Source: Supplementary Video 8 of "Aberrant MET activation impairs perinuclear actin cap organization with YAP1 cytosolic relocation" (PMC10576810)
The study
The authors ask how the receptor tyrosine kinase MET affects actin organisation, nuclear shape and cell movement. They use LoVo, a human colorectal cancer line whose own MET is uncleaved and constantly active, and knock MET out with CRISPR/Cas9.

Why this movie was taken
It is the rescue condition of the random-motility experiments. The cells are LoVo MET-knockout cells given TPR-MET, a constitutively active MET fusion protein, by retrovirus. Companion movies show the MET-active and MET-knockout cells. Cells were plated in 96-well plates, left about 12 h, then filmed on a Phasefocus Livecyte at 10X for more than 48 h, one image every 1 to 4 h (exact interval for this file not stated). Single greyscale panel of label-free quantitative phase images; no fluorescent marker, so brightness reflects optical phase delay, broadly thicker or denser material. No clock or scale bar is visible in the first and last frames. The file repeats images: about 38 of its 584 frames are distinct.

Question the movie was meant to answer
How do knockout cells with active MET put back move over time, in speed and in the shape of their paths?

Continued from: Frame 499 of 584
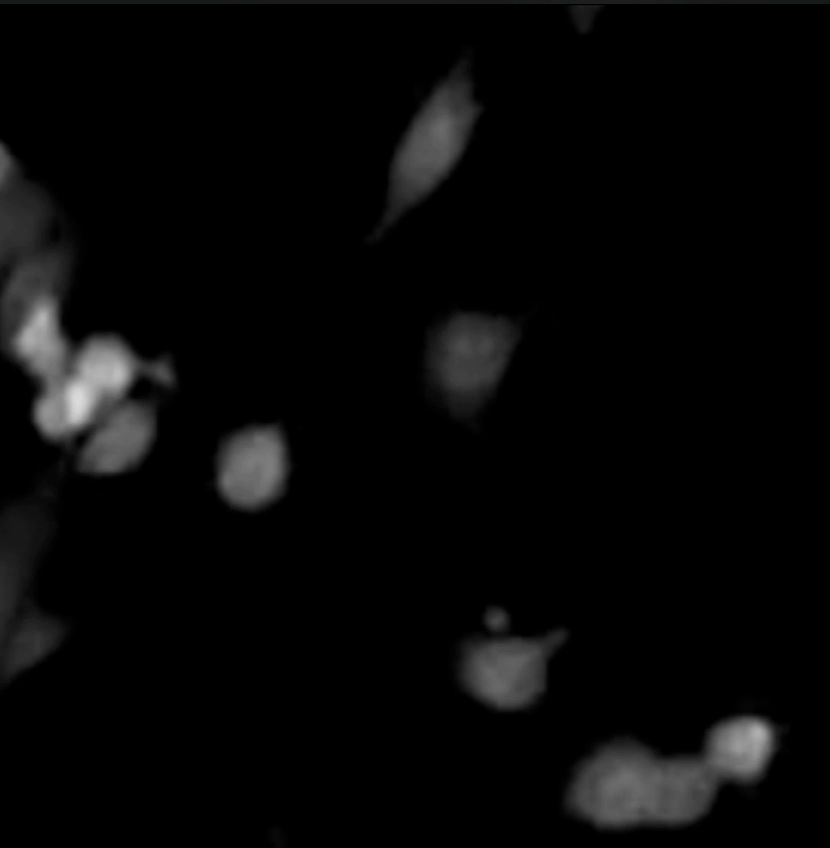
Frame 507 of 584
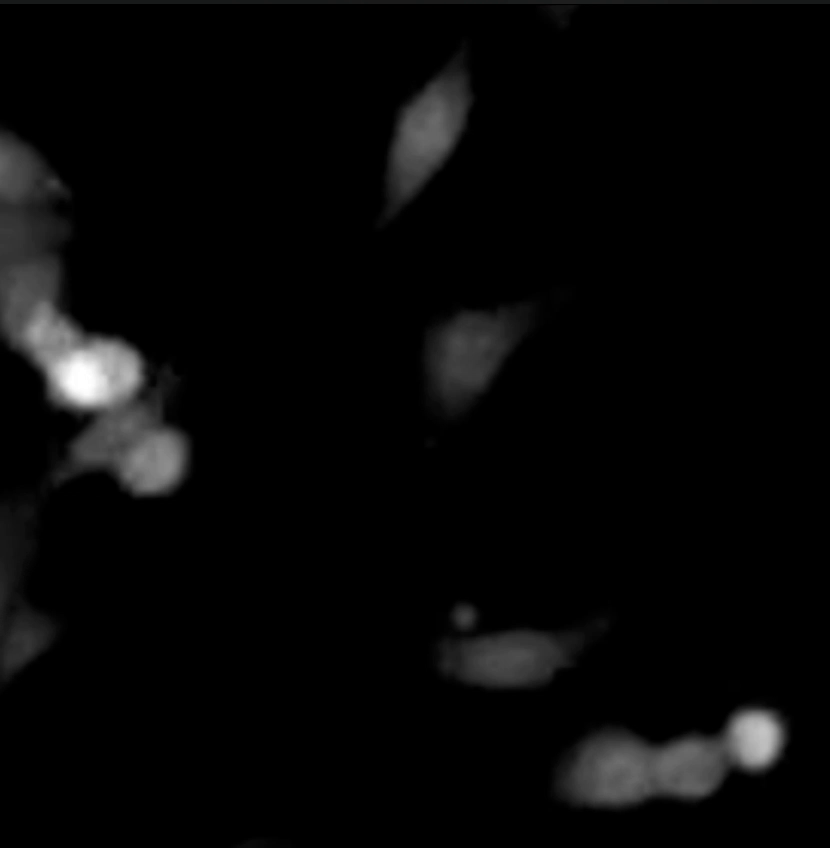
The bodies from the large cell pack closer together: two lobes now overlap in one smooth oval with a very dense core, while the body above turns grainier and less dense. None re-spreads yet, so condensing apoptotic bodies and unspread daughters both remain possible. Overlap along the light path would itself raise the phase delay, so the bright core is not evidence of condensation, and the site has lost none of its integrated phase delay. The necked remnant fades to a faint wisp. The adjoining oval cell flattens under the cluster into a thin, cornered shape, perhaps gaining grip; engulfment is not shown.

The compact left-central cell apparently reverses once more, crossing more than its own width in one step to touch this flattened cell, so its retreat from the cluster was not lasting avoidance.

The particle-carrying cell flattens into a spindle as its short process lengthens, but its body hardly advances: protrusion has yet to become travel. The ragged-fronted cell similarly extends one corner. In the chain of three, the end daughter becomes a denser, smooth sphere, perhaps through weak adhesion or early death, yet contact holds.

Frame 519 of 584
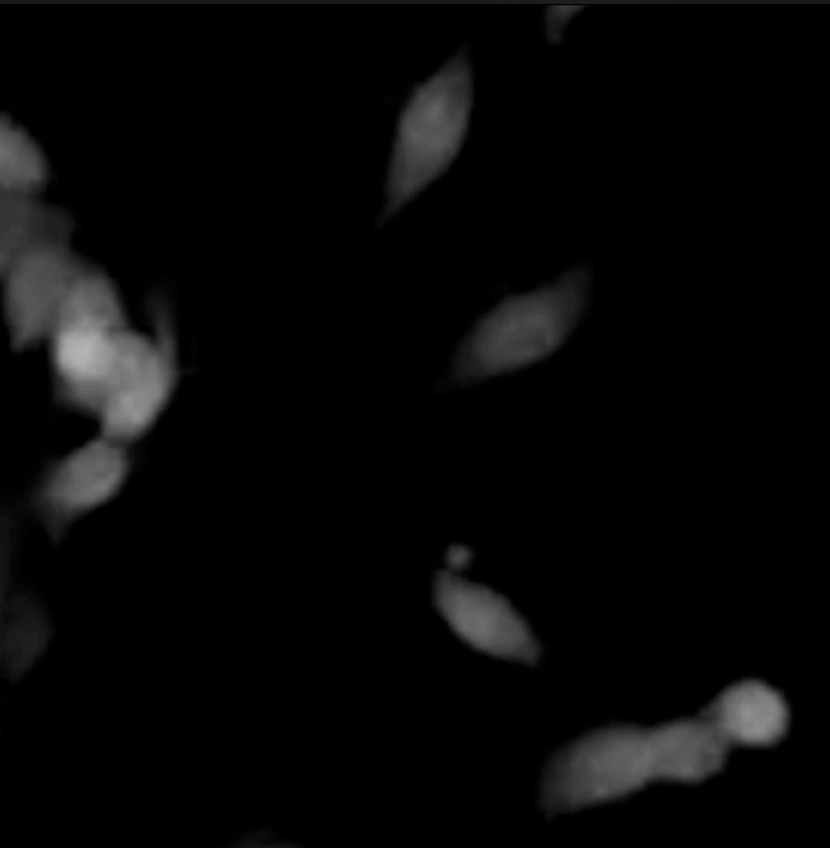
The bodies from the large cell lose their extreme peak phase delay and lengthen within one sampling step, while the phase delay integrated over the whole pile stays the same. Material has therefore spread out rather than leaked, as expected of living bodies regaining adhesion. In other cell lines, dying cells show a steep fall in dry mass when the membrane ruptures or the cell fragments (PMC6994697); none is seen here. Elongated, smooth bodies overlap at one dense spot, with a curved one alongside a faint thin process. This favours re-spreading daughters over apoptosis, although the flattened and compact neighbours may have moved into the pile. An oval cell now extends a tail away below, probably one of those neighbours.

The ragged-fronted cell moves along its extended corner and becomes bipolar, so this protrusion gained grip and became travel. The particle-carrying cell does the opposite: it withdraws its process, swings its axis and moves back, its former rear tip now beside the particle.

The chain's end sphere enlarges and loses phase delay without dividing, which weakens early death. The upper spindle stays put.

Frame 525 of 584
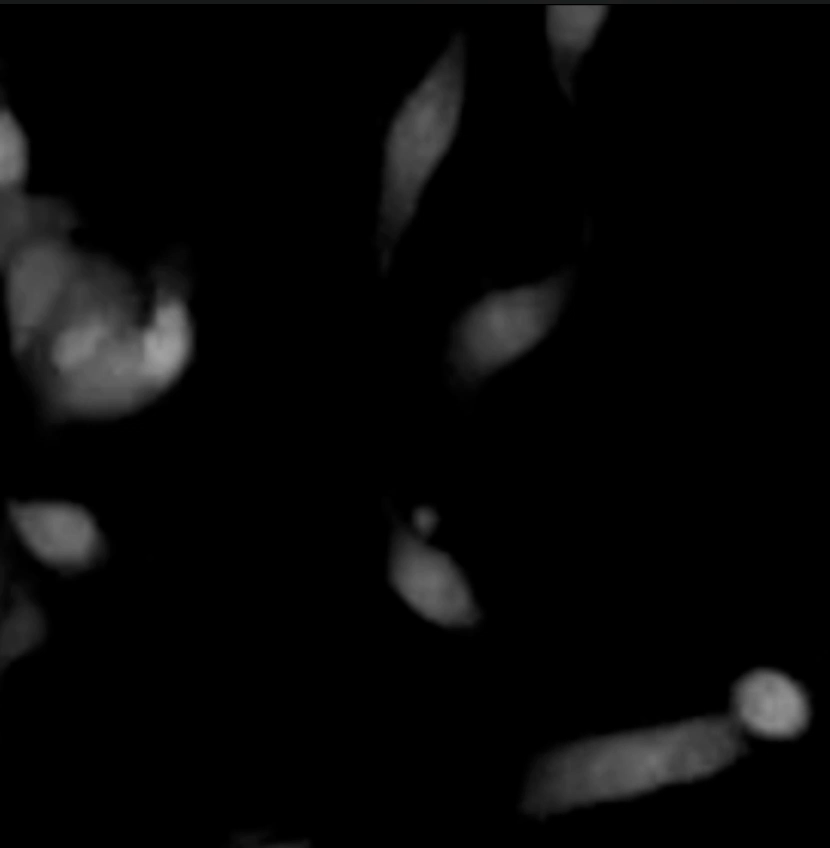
The pile where the large cell broke up is flattening: a broad sheet of low phase delay with a smooth, curved margin now spreads there, with two dense bodies in or on it. This looks like living cytoplasm gaining adhesion, so it adds to the case for daughters re-spreading after a difficult division. The pile loses only about as much integrated phase delay as the departing oval cell carries away. A neighbour spreading under the dense bodies would look similar, so the origin of each part is unproven. The oval cell below breaks contact and moves off with its taper redirected.

The particle-carrying cell keeps its new direction, advancing behind a faint, thin process with the particle still beside its tip, so this reversal became real travel. The ragged-fronted cell shortens, probably by retraction, and the upper spindle lengthens its lower tail. A cell enters at the top edge, process first.

In the lowest chain, the two flat cells lose their visible waist and form one long, smooth body. Tight adhesion is likelier than fusion, but phase delay cannot show the membrane between them. The end sphere stays round and undivided, its contact now narrow.

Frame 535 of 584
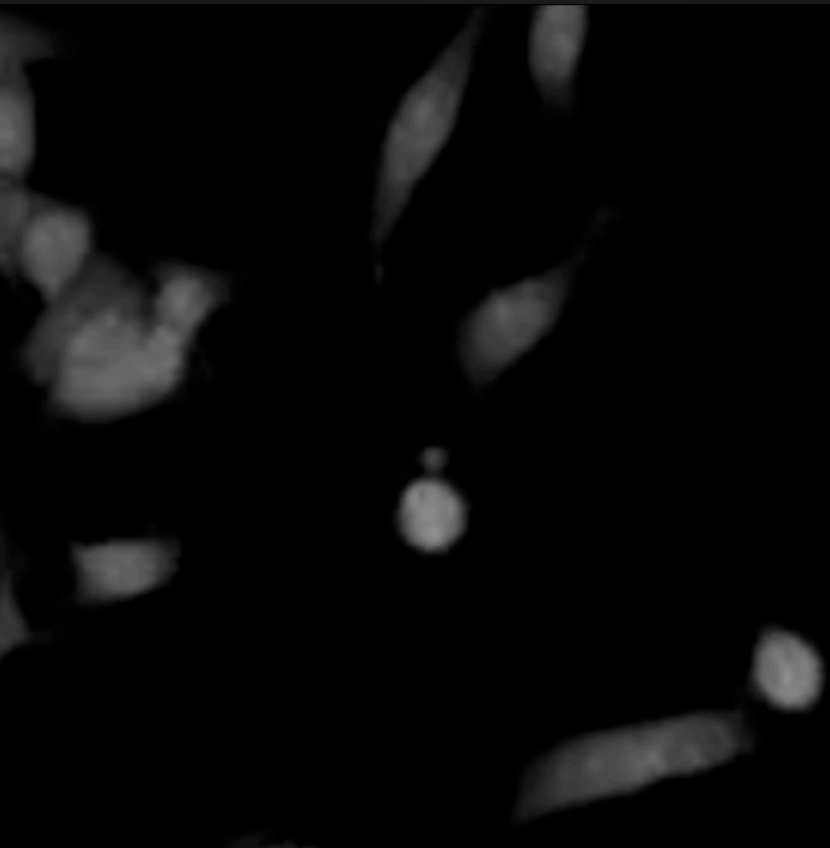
The mass left by the large cell now looks mostly like living, adherent cells. Its two very dense bodies are gone within one sampling step, leaving a broad, layered sheet that may be more than one cell, with fine edge processes, a smaller cornered body joined to it and a rounder one tapering toward it. The integrated phase delay has not fallen as the dense bodies disappeared, so they spread rather than lysed. Re-spreading after a difficult division is now well favoured over apoptosis, but neighbours that joined the pile blur the count of daughters.

The particle-carrying cell advances nearly its own width and becomes a dense sphere, the particle moving ahead with it. Probably its front held while contraction stripped the other adhesions; mitotic rounding is possible, but its earlier roundings passed without division.

The end sphere pulls off the long body and gains a slight point, so that contact was reversible, while the long body stays put. The oval cell travels inward behind a blunt, ragged front. The ragged-fronted cell re-extends a long, thin process without moving its body.

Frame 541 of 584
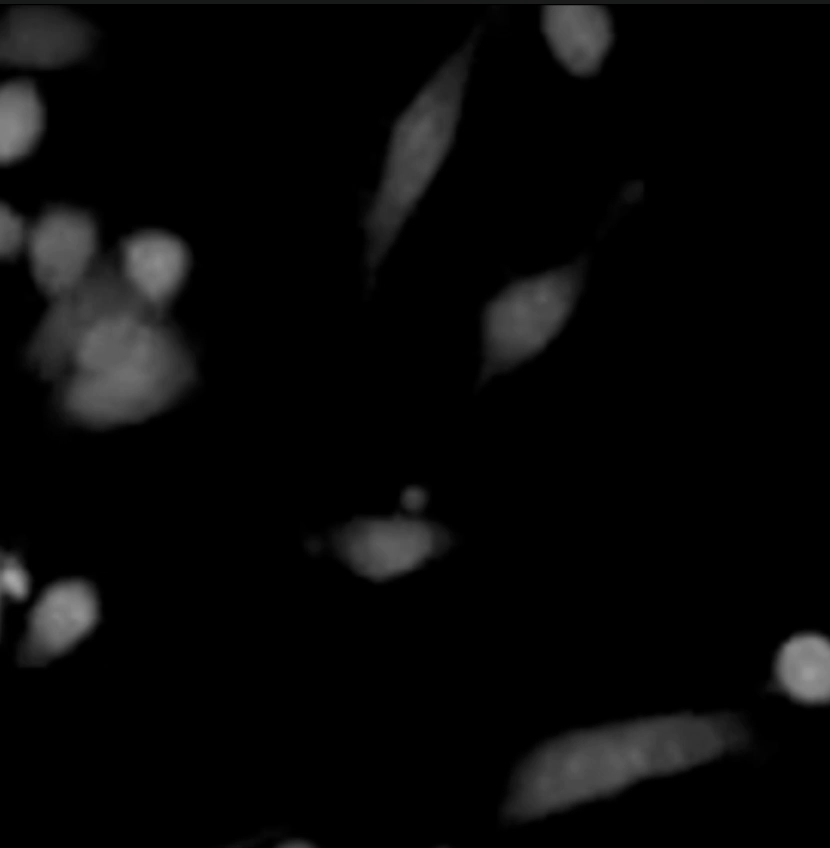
The particle-carrying cell regains adhesion within one sampling step: its dense sphere flattens into a thinner body with two tapered poles and shifts sideways. No second cell appears, so its latest rounding was again not mitotic. Its particle stays beside the flank, further supporting attachment, while its new axis breaks the earlier run.

Living behaviour continues at the site of the large cell. The smaller cornered body withdraws its corners and thickens, keeping only a narrow taper to its broad neighbour, which spreads a pointed margin outward. Contraction is probably loosening their contact, and re-spreading after abnormal division remains favoured but unproven.

The oval cell seems to reverse, becoming compact near the field edge with a short tail, so its blunt front did not sustain travel. The ragged-fronted cell inches toward its process, whose strand has thinned behind a small knob; the tip may be anchored or breaking away. The end sphere moves farther from the unchanged long body, trailing a faint point that may be a retraction fibre.

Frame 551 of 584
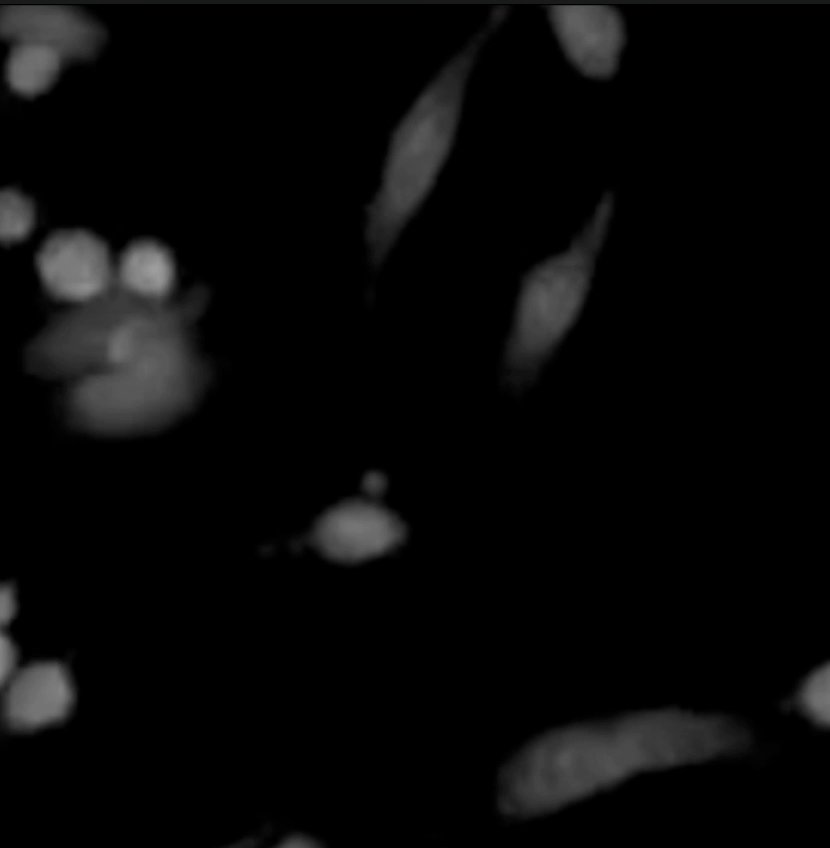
The oval cell near the field edge turns its reversal into travel: its body advances along its short tail, so that tail was a new front. It is now compact and next to edge cells, with a faint fibre at its former rear, probably left by incomplete detachment. The particle-carrying cell also shifts toward its thin, beaded process and thickens, taking the particle along, as expected if the tip grips while contraction gathers the body.

The ragged-fronted cell's process thickens as the knob disappears and its body edges forward. Cytoplasm is probably filling an anchored front, making tip breakage less likely.

At the large cell's site, two neighbours round up, while the broad mass now resolves into at least two overlapping flat cells, one extending a blunt process. They could be the large cell's daughters, or one daughter beside a neighbour that joined the pile. The long body regains a slight waist, favouring two adhering cells over fusion, as the end sphere retreats toward the edge.

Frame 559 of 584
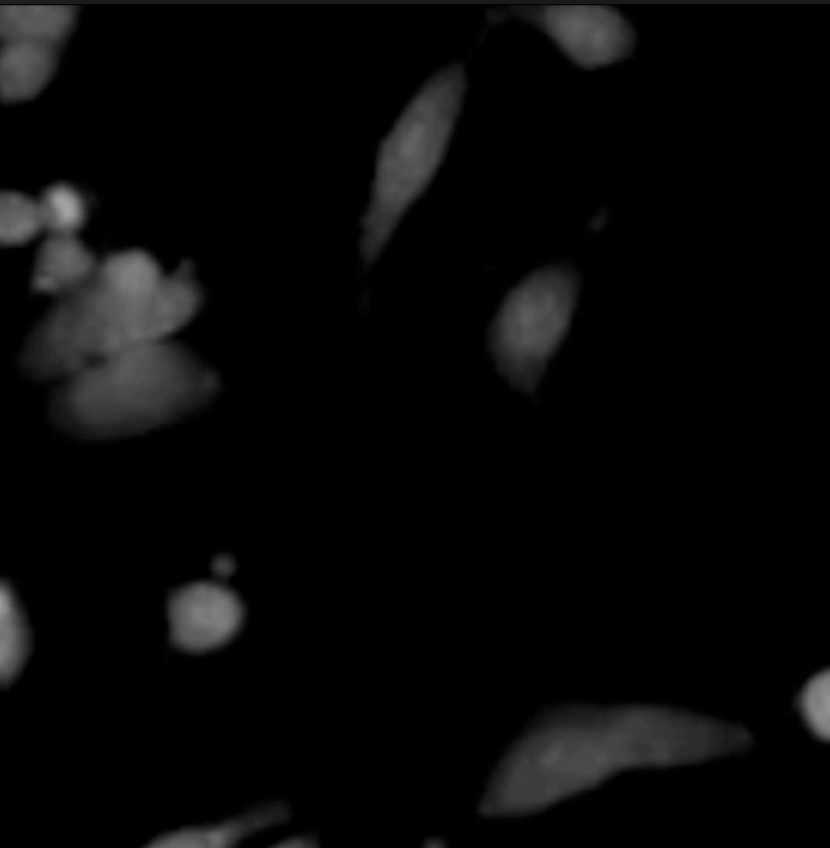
The particle-carrying cell completes a fast pull: in one sampling step its body travels almost two cell widths, past the old tip of its beaded process, and ends compact with a blunt leading edge. Probably the process gripped, contraction hauled the body in, and a new front carried it on. The particle keeps its place beside the cell, strong support for attachment.

The ragged-fronted cell does the reverse, shifting backward while a fragment stays near the former process tip. Either the anchored tip tore off or it is still joined by a strand too thin to register. The upper spindle also shortens its upper tail to a faint strand, which approaches a new process from the top-edge cell.

At the large cell's site, a cleft now separates two flat cells, confirming more than one. The larger rounded neighbour gives way to a small, grainy body with a denser one above; the two carry nearly equal phase delay and together about what the rounded cell had, so it has most likely divided. Its sibling in rounding sinks back toward the flat cells. Another process-bearing cell enters from the bottom edge.

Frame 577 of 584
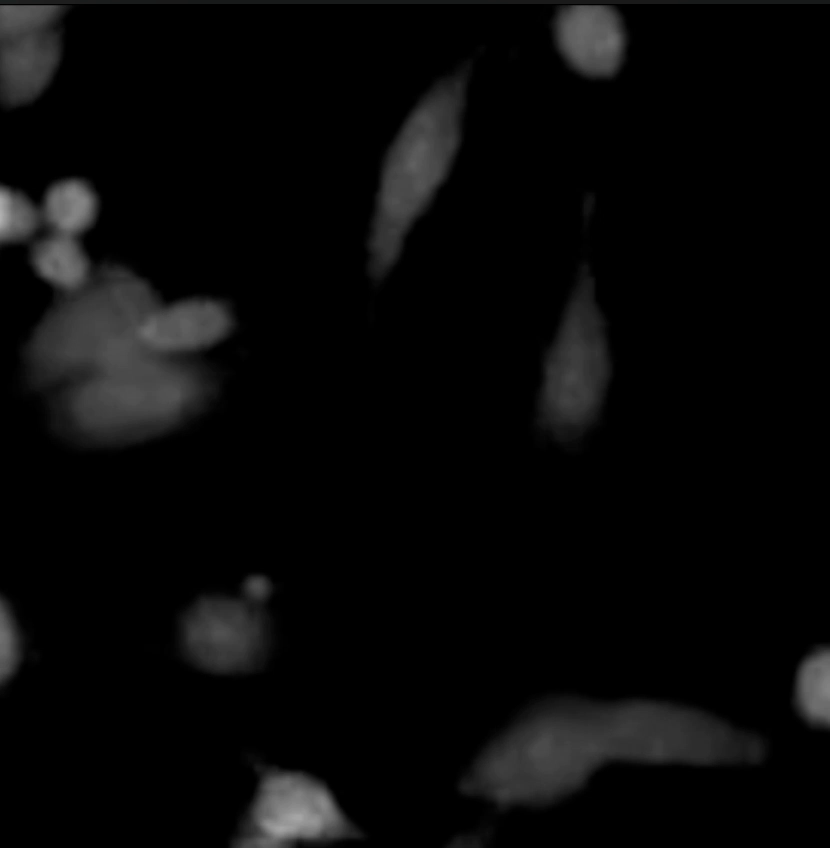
The ragged-fronted cell turns its backward shift into sustained travel, moving away from its old process behind a broad, soft-edged front. The fragment at the former tip now ends a thin strand running to its body, so the tip probably stayed anchored and the old front has become a trailing tail.

The particle-carrying cell stops its fast run, flattening almost in place into a round, thin body with no dominant front. The bottom-edge cell enters as a dense oval, then opens several corners.

At the large cell's site, the rounded body flattens into or behind the upper flat cell, while the cornered one becomes a smooth oval shifting outward. The grainy body and its denser neighbour become two smooth spheres of similar size and phase delay, each about half of the rounded cell they replaced: living daughters, not fragments. The site as a whole has kept its integrated phase delay since the large cell broke up, which argues against that cell having died and lysed.

The top-edge cell withdraws its process, so no lasting contact formed. The long body's waist deepens, again favouring two adhering cells.

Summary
Rescued LoVo cells crawl by protruding, gripping, contracting and releasing their rear. In other work, TPR-MET couples through GRB2 and SHC to RAS-MAPK and PI3K signalling (PMC4234027); none of this is visible here. Times are frame numbers, because the interval is unknown. At frame 313, sparse cells mix thin, polarised spindles with thick, compact shapes; the lowest pair are new daughters. From 339 to 415 cells round up, re-spread and send out long processes, some of which anchor while the body is pulled toward them. One central cell holds a direction to 439, stalls by 457, reverses, and makes a fast pull by 559 before flattening at 577. Most contacts are brief, although the lower pair is still joined at 481. Its outer cell has divided by 493, and two cells there later form one long adherent mass. Other divisions are likely by 339 in the upper cluster and by 559 near the left edge. A very large cell rounds at 481 and breaks into lobes at 493; by 535 spread, living cells occupy its site, some possibly neighbours. Local crowding rises as cells enter and divide.

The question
Partly answered. Rescued cells move in bursts: long, nearly stationary reshaping, then jumps of about one to two cell widths within a sampling step. The median shift is about 0.2 cell diameters per step. Paths mostly wander and reverse, with short persistent runs. The particle-carrying cell travels far with several turns (415–439, 519–535, 551–559). The crescent-shaped, later ragged-fronted cell explores repeatedly but, if its identity held across gaps, ends at 577 near its position at 313. The upper spindle (493–577) and lower pair (313–457) barely travel. The file holds 66 distinct images; over more than 48 h this would fit roughly hourly sampling, but without a clock or scale true speed cannot be given, and sparse sampling underestimates path length. In the companion movies the same measure gives about 0.5 diameters per step for MET-active cells and 0.1 for knockout cells. That suggests partial rescue only if sampling matches; with one small field per condition it is not a test.

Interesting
1. One cell keeps a small particle through rounding, reversals and its fastest pull (313, 493, 535, 577). A matching particle rode on its mother before the mother divided (259–268), so it is not a midbody remnant of that division. It could be a tethered cell fragment or adherent debris. Attachment is nearly certain, its nature unknown. A membrane dye, annexin V and higher-magnification imaging would test this.

2. The large cell's breakup into dense lobes, followed by living sheets at the same site (481–559), is probably a violent, perhaps abnormal division. The lower pair's mother looked similarly lobed (295) just before two daughters appeared, the large cell carried about twice an ordinary mitotic cell's phase delay, and the site never lost the mass that a lysing cell would lose (PMC6994697). Apoptosis with neighbours spreading under the remains is less likely but not excluded, and the number of daughters is unknown. A histone reporter with a caspase-3 sensor, imaged every few minutes, would separate them.

3. Cells repeatedly become spheres and re-spread without dividing, notably the particle-carrying cell (493, 535). Contraction may outpace adhesion, making rounding part of their crawling. I am fairly confident that no division followed, but unsure of the cause. Paxillin and myosin reporters, with mild ROCK inhibition, would test it; comparing rounding frequency with the knockout would test whether MET matters.

